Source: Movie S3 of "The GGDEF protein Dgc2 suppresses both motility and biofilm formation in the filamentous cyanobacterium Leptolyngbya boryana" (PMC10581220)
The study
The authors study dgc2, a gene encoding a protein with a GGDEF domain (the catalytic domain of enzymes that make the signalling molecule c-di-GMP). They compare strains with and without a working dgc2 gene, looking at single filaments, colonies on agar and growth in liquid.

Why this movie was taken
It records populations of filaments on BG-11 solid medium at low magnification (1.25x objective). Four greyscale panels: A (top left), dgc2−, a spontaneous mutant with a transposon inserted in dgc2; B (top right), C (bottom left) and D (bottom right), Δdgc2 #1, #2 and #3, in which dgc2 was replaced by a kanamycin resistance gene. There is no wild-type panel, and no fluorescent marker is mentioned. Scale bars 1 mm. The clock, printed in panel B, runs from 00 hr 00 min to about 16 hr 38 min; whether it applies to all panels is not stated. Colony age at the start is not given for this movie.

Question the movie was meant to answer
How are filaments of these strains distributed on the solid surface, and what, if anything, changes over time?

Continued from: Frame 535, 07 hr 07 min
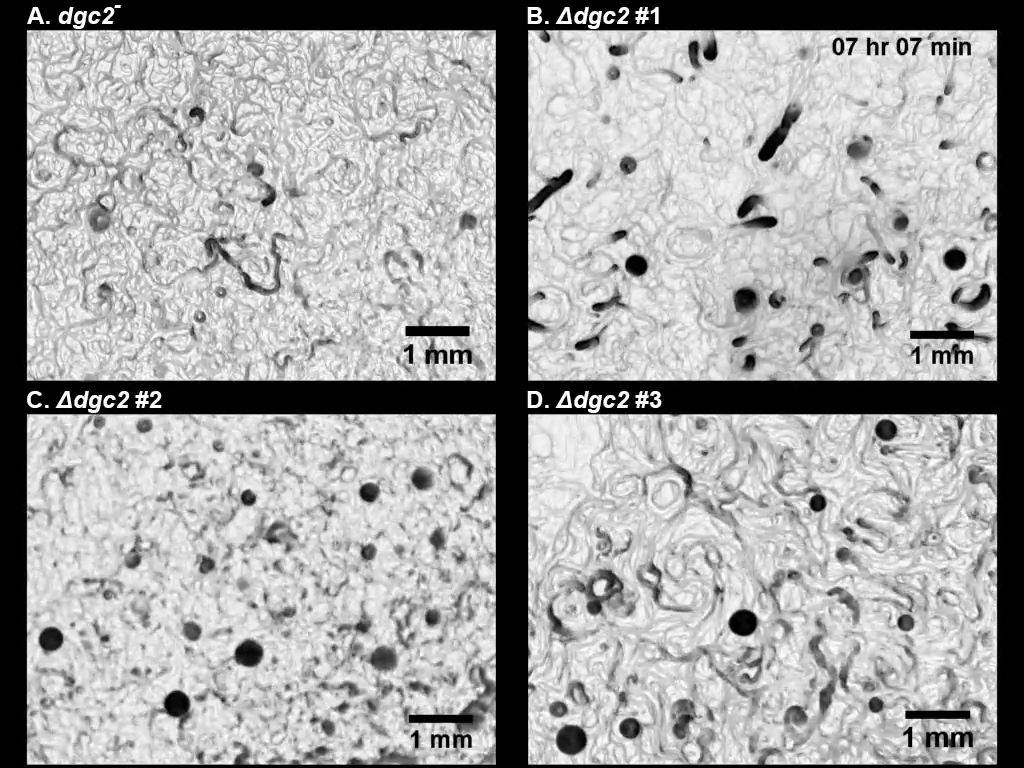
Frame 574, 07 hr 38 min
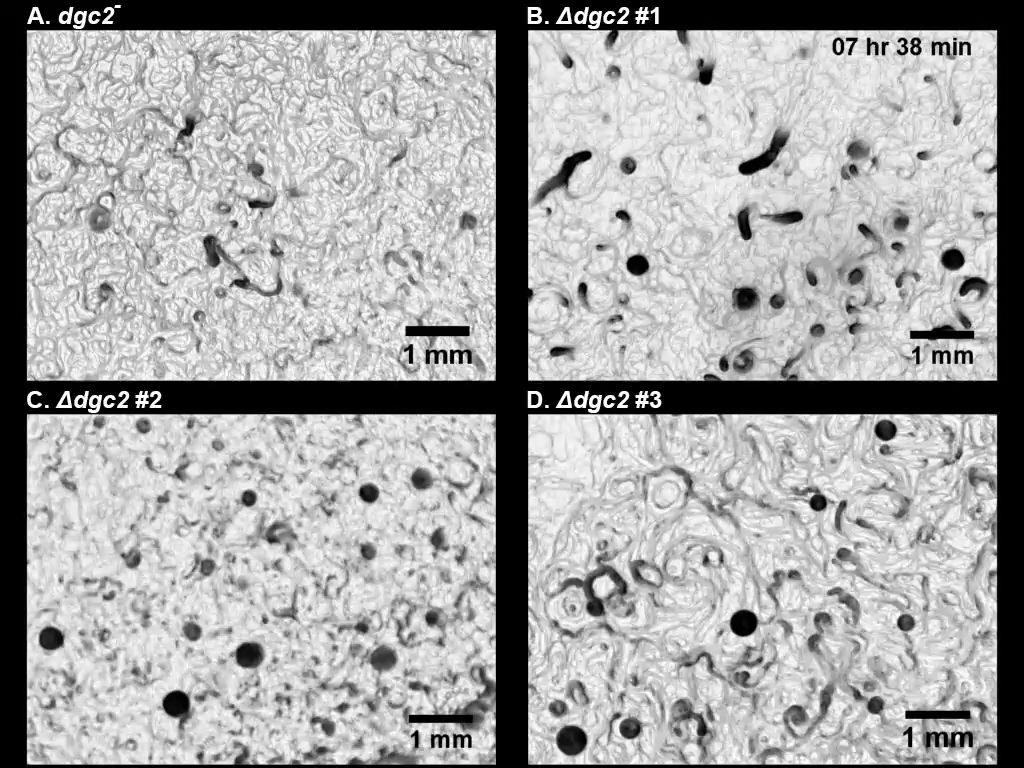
Gliding bundles in Δdgc2 #1 keep their identity through close contact: the thick hook and the bundle lying beneath it separate instead of merging. The hook straightens and heads away behind its neighbour's tail, while the neighbour advances in a different direction at about 0.2 µm/s. Side-by-side contact is therefore not enough to bind bundles together; probably filaments follow their own leaders unless they align closely with the other group.

The thick comet advances at roughly 0.2 µm/s while its front bends clockwise, and a smaller bundle hooks counterclockwise near a stable disc. Two neighbouring curls take opposite courses: one fills in as a small compact body, while another spreads into a paler ring. The dispersing disc still retains its small core, perhaps because those filaments keep circling.

In dgc2−, one arm of the V-shaped bundle thickens as the other thins. In Δdgc2 #3, the lobed cluster's rings become better defined, while the spiral loses its concentric order: small rings and hooks now occupy its interior, probably as filaments that had shared one large circuit take up tighter local ones. The large Δdgc2 #2 discs hold.

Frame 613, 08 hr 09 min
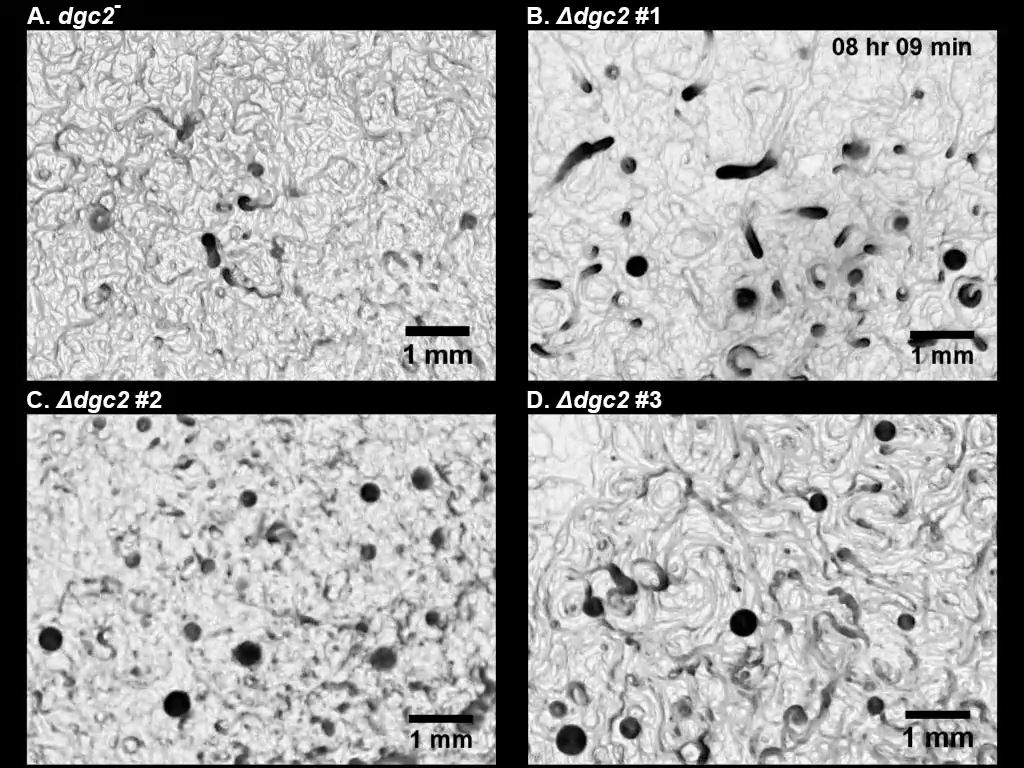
Gliding bundles in Δdgc2 #1 keep travelling after separating, so the earlier contact left no lasting bond. The former hook is now a straight comet gliding away from its neighbour; their fronts, like that of the clockwise-bending thick comet, advance at about 0.2 µm/s. The speed is steady, so changes in shape probably come from steering rather than altered propulsion. A smaller bundle shows this by turning counterclockwise through an arch, emerging heading almost back across its path without visibly backing up.

Circling groups again diverge. Near the lower edge, a tight curl and an adjoining small body open into one wide crescent, and a small body beside a dense disc loosens. The right-hand crescent instead winds into a compact, nearly closed coil, probably by following its own trail.

In dgc2−, the V-shaped bundle's thick arm contracts as the other thins. In Δdgc2 #3, the lobed cluster's main ring breaks into a short, thick bundle and separate bodies, while the former spiral survives only as a rounded patch of meshwork with a few curls. The large Δdgc2 #2 discs hold.

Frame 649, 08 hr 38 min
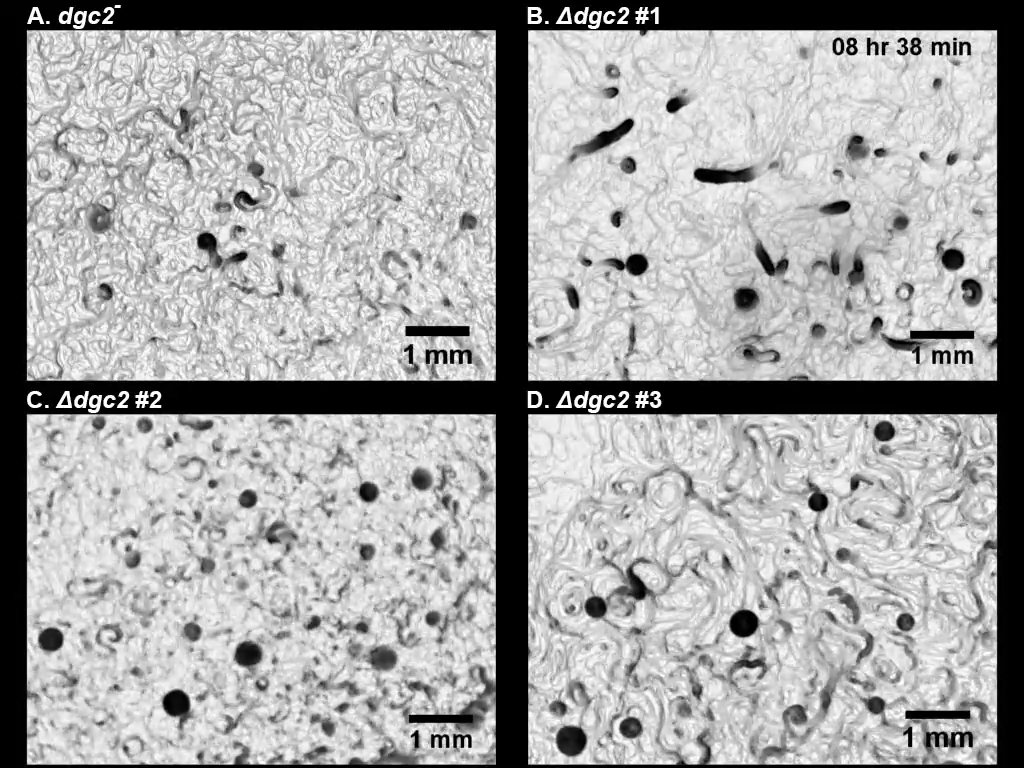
Gliding bundles in Δdgc2 #1 are converging and meeting, and most encounters are still unresolved. A short bundle glides head-first into the large stationary disc on the left, but the disc has not enlarged and its tail is still outside, so capture has not been shown. Nearby, a bundle turns counterclockwise onto a smaller disc, while a comet and a small body moving toward it meet in a V. The thick comet straightens as it travels at about 0.19 µm/s, so its earlier clockwise bend was temporary, supporting steering rather than fixed turning.

Circling remains reversible: the wide lower crescent breaks into a thin, hooked loop, and the compact right-hand coil reopens into a crescent, probably as filaments drift outward.

In dgc2−, a short bundle curls into a crescent, and the former V becomes a dense rounded head joined to a short bundle. In Δdgc2 #3, the remnants of the lobed cluster gather into a thick hook at the edge of the disordered patch where the spiral had been. The large Δdgc2 #2 discs hold beside small, curling bundles.

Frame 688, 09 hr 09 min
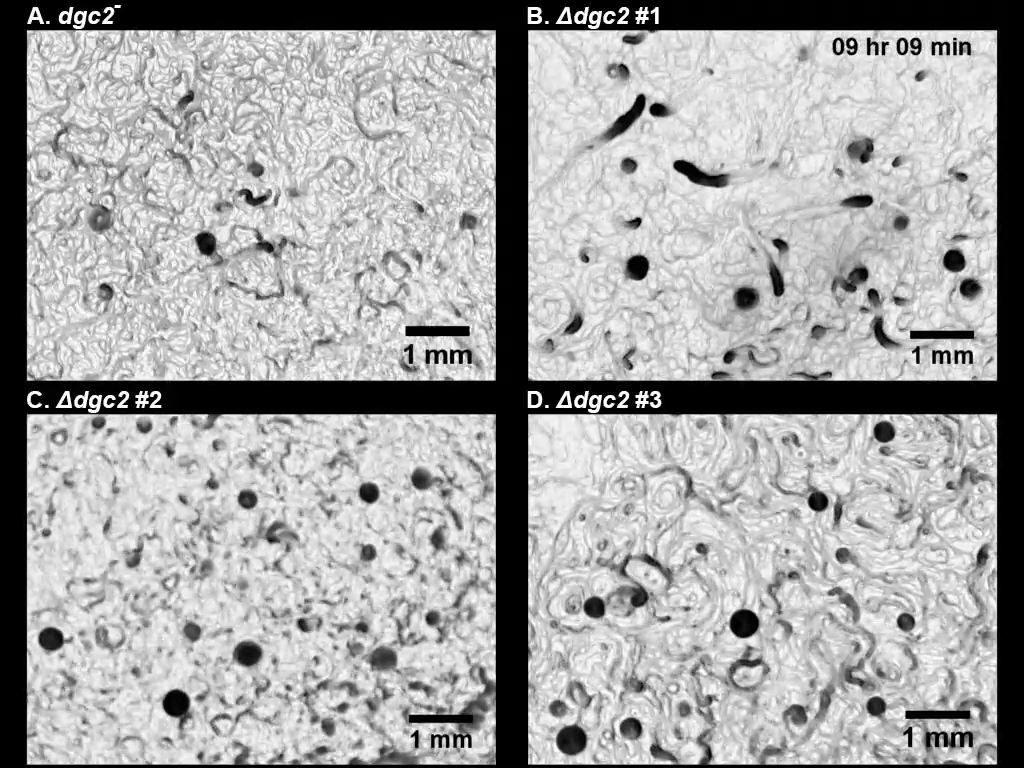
Gliding bundles in Δdgc2 #1 resolve two of the open encounters, with opposite outcomes. The short bundle's tail drains into the left disc within about 20 minutes, and the disc comes out round and wider, about 0.36 mm against 0.32 mm before, so this was capture. The comet and small body that met in a V instead slide past each other and move apart. Perhaps opposed headings kept their filaments from joining. The bundle on the smaller disc remains in contact without clearly merging.

The reopened right-hand crescent winds into a compact disc, supporting self-following as one packing route. The thick comet resumes bending clockwise at nearly 0.2 µm/s, while a small comet approaches another large bundle's front.

In dgc2−, the dense head rounds into a disc while the attached bundle spreads into a thin loop, so one aggregate can compact and disperse simultaneously. In Δdgc2 #3, the thick hook opens into an oval ring within the patch the spiral once filled. The large Δdgc2 #2 discs hold as a nearby hook closes into a ring.

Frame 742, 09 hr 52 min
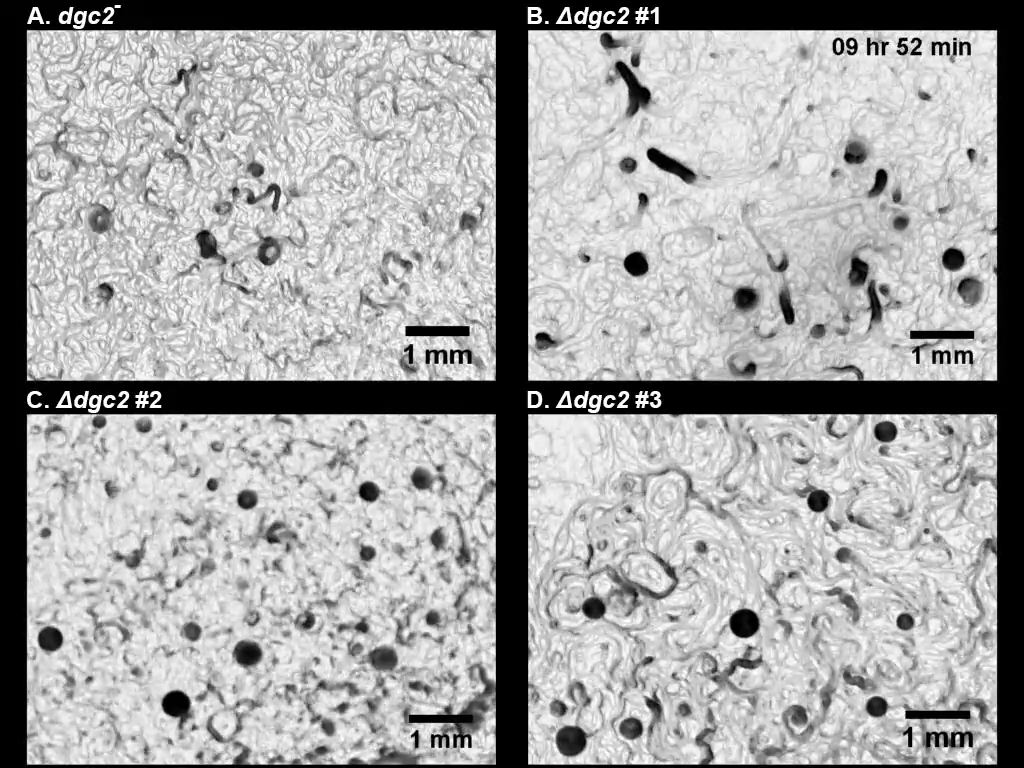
Gliding bundles in Δdgc2 #1 resolve another open encounter, this time by joining: the small comet runs into the larger bundle's flank and partly sinks in, leaving a knob. The larger bundle's front meanwhile bends counterclockwise. It had probably begun to turn under its own steering, though a push from the newcomer is also possible. Near the lower left, another bundle runs into a small body and rounds up with it.

Packing remains temporary. The right-hand disc that had just compacted is already paler, with filaments concentrated along one side, so self-following did not lock it closed. The bundle on the smaller disc has drawn into a single irregular mass with it. The thick comet straightens and still advances at about 0.2 µm/s, while a shorter one turns counterclockwise through roughly 70°.

In dgc2−, the thin loop largely disappears as its dense segment closes into a small ring, while the neighbouring disc becomes irregular. In Δdgc2 #3, the oval ring widens and thins, and another ring opens into a short bundle. The large Δdgc2 #2 discs hold.

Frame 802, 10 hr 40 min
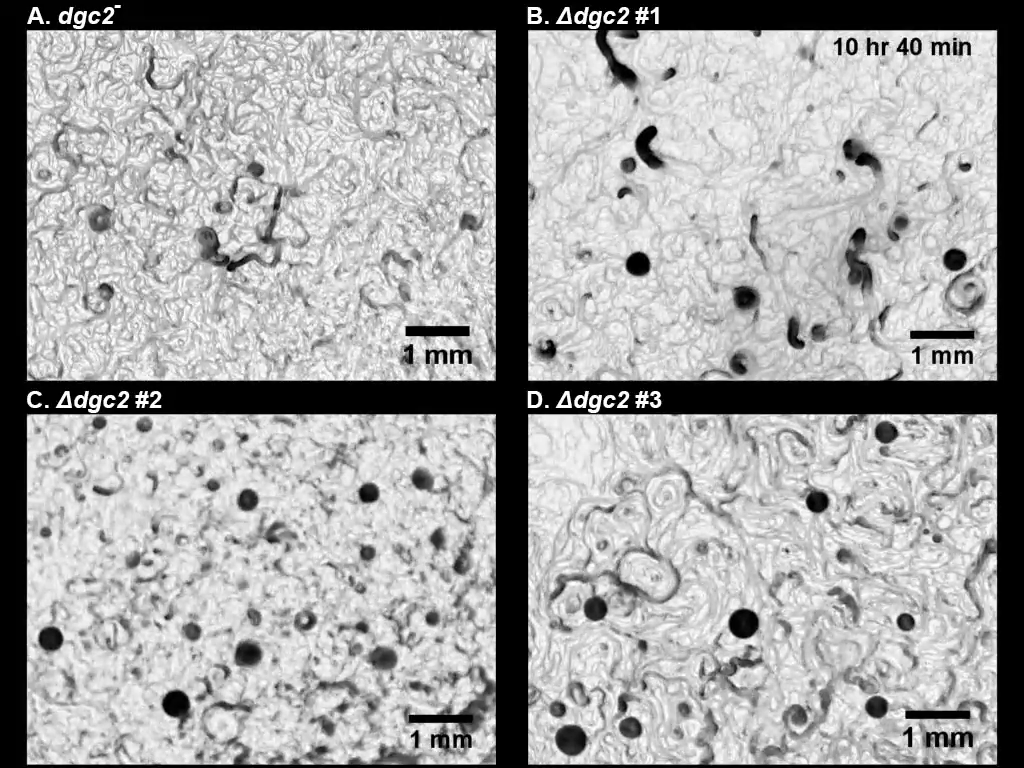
Circling filaments in Δdgc2 #1 loosen without scattering: the right-hand disc, already paler, opens into a concentric coil about 0.6 mm wide. That coiled layout suggests they had been circling inside the disc, and probably turn on wider tracks now that packing has eased. Nearby, a hooked bundle swings round and glides back up the faint strand it came from, consistent with filaments following a slime trail.

Contacts continue. A comet enters the irregular mass as a new head pushes out above it, and another curls counterclockwise against a paler disc, its fate open. The joined knob travels on with its larger bundle, so that merger holds. The thick comet bends clockwise into a crescent, its front slowing to roughly 0.1 µm/s, so propulsion is less steady than I inferred earlier.

In dgc2−, the small ring unwinds into an angular bundle as its neighbouring disc pales. In Δdgc2 #3, the oval ring rounds up beside a lengthening bundle. The large Δdgc2 #2 discs hold.

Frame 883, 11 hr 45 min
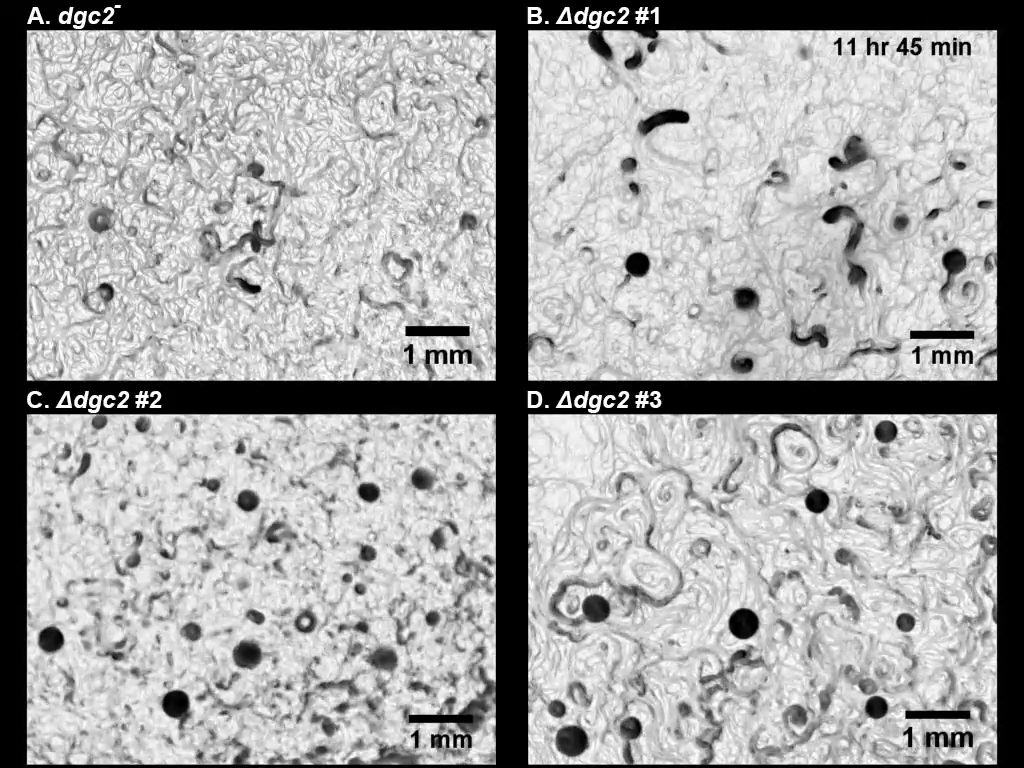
Gliding filaments in Δdgc2 #1 are drawing packed groups out into travelling bundles, while other groups pass into neighbours. The irregular mass is pulled out behind its new head into a bundle over 1 mm long, whose front then bends counterclockwise, suggesting that leading filaments set the course for aligned followers. The bundle curled against the paler disc wraps beneath it, and within about 35 minutes the disc is no longer distinct; both have become a serpentine bundle. Wrapping can therefore unravel a disc as well as feed it.

The concentric coil becomes linked to the adjacent dense disc and thins just as that disc begins to widen, so its filaments are probably being captured. The thick comet opens from its crescent and keeps turning clockwise at about 0.15 µm/s, so its slowdown did not lead to coiling.

In dgc2−, the pale disc opens into a ring and the angular bundle breaks into short pieces. In Δdgc2 #3, a bundle loops around a dense disc, which widens from about 0.34 to 0.40 mm, so filaments are already entering it. Elsewhere there, a dense arc circles clockwise round a newly opened ring. The large Δdgc2 #2 discs hold.

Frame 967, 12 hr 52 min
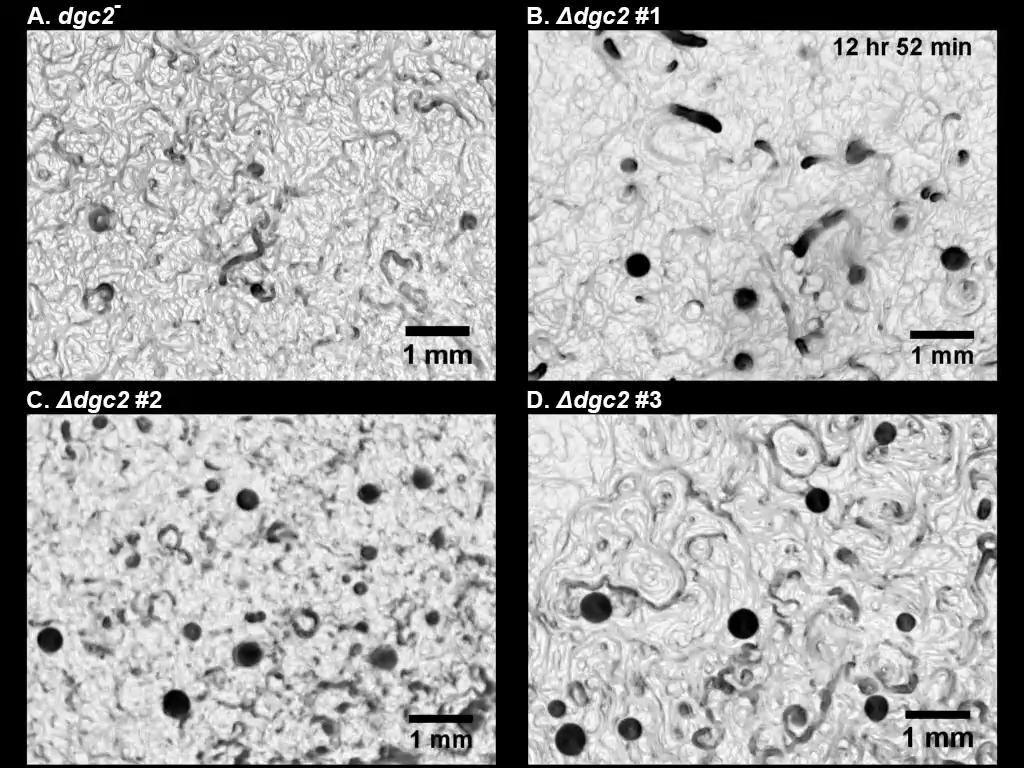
Packed filaments are being captured into some discs while leaving others. In Δdgc2 #3, the bundle looped around a dense disc now drains into it. The loop vanishes and the disc widens further, from about 0.40 to 0.46 mm, so wrapping was an early stage of capture. In Δdgc2 #1, the coil fades to a small remnant as its neighbouring disc enlarges slightly, which supports the capture I suspected.

The long Δdgc2 #1 bundle's middle follows its front round the counterclockwise bend at roughly 0.2 µm/s, fitting leader-following. Its rear stays behind as a compact body, probably because those filaments were circling rather than aligned. A small comet pulls away from a pale body, and the serpentine bundle frays into thin strands.

In Δdgc2 #3, the dense arc keeps travelling clockwise around its ring before spreading. In dgc2−, one bundle elongates as another curls up. The large Δdgc2 #2 discs hold while a small ring widens.

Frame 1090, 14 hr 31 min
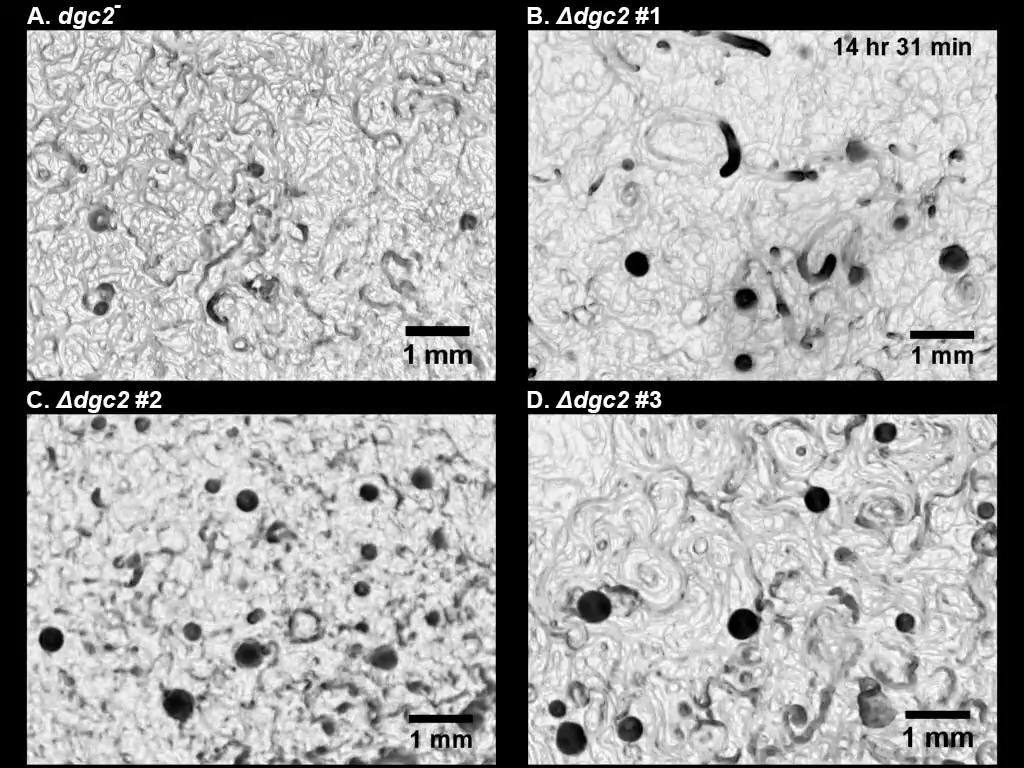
Gliding bundles are tightening their turns at the front while filaments elsewhere pack or spread. In Δdgc2 #1, the long bundle's front swings counterclockwise through more than half a turn into a J beside a pale disc, without merging. Its followers still trace the bend, supporting leader-following, and its head now points back toward its own path. Whether it closes is open. Two small comets also turn counterclockwise and come to lie nearly end to end, while the thick comet bends clockwise, slowing to roughly 0.1 µm/s. The right-hand disc, enlarged by the captured coil, looks unchanged, but in the paper's close-up its filaments switch from circling counterclockwise to clockwise at about 14:00, and it then begins to pale.

In Δdgc2 #3, the bundle bounding the spiral's former area shortens, leaving a clump against the left disc, which enlarges from about 0.46 to 0.50 mm, consistent with capture. Loose, fine strands fill that area in place of the old spiral. The lower-right disc instead spreads into a paler, lobed mass within about an hour, probably as its filaments lose tight circulation.

In dgc2−, the long bundle stretches thin and hooks counterclockwise, while the dense curl beside it breaks up. The large Δdgc2 #2 discs hold as a neighbouring ring widens.

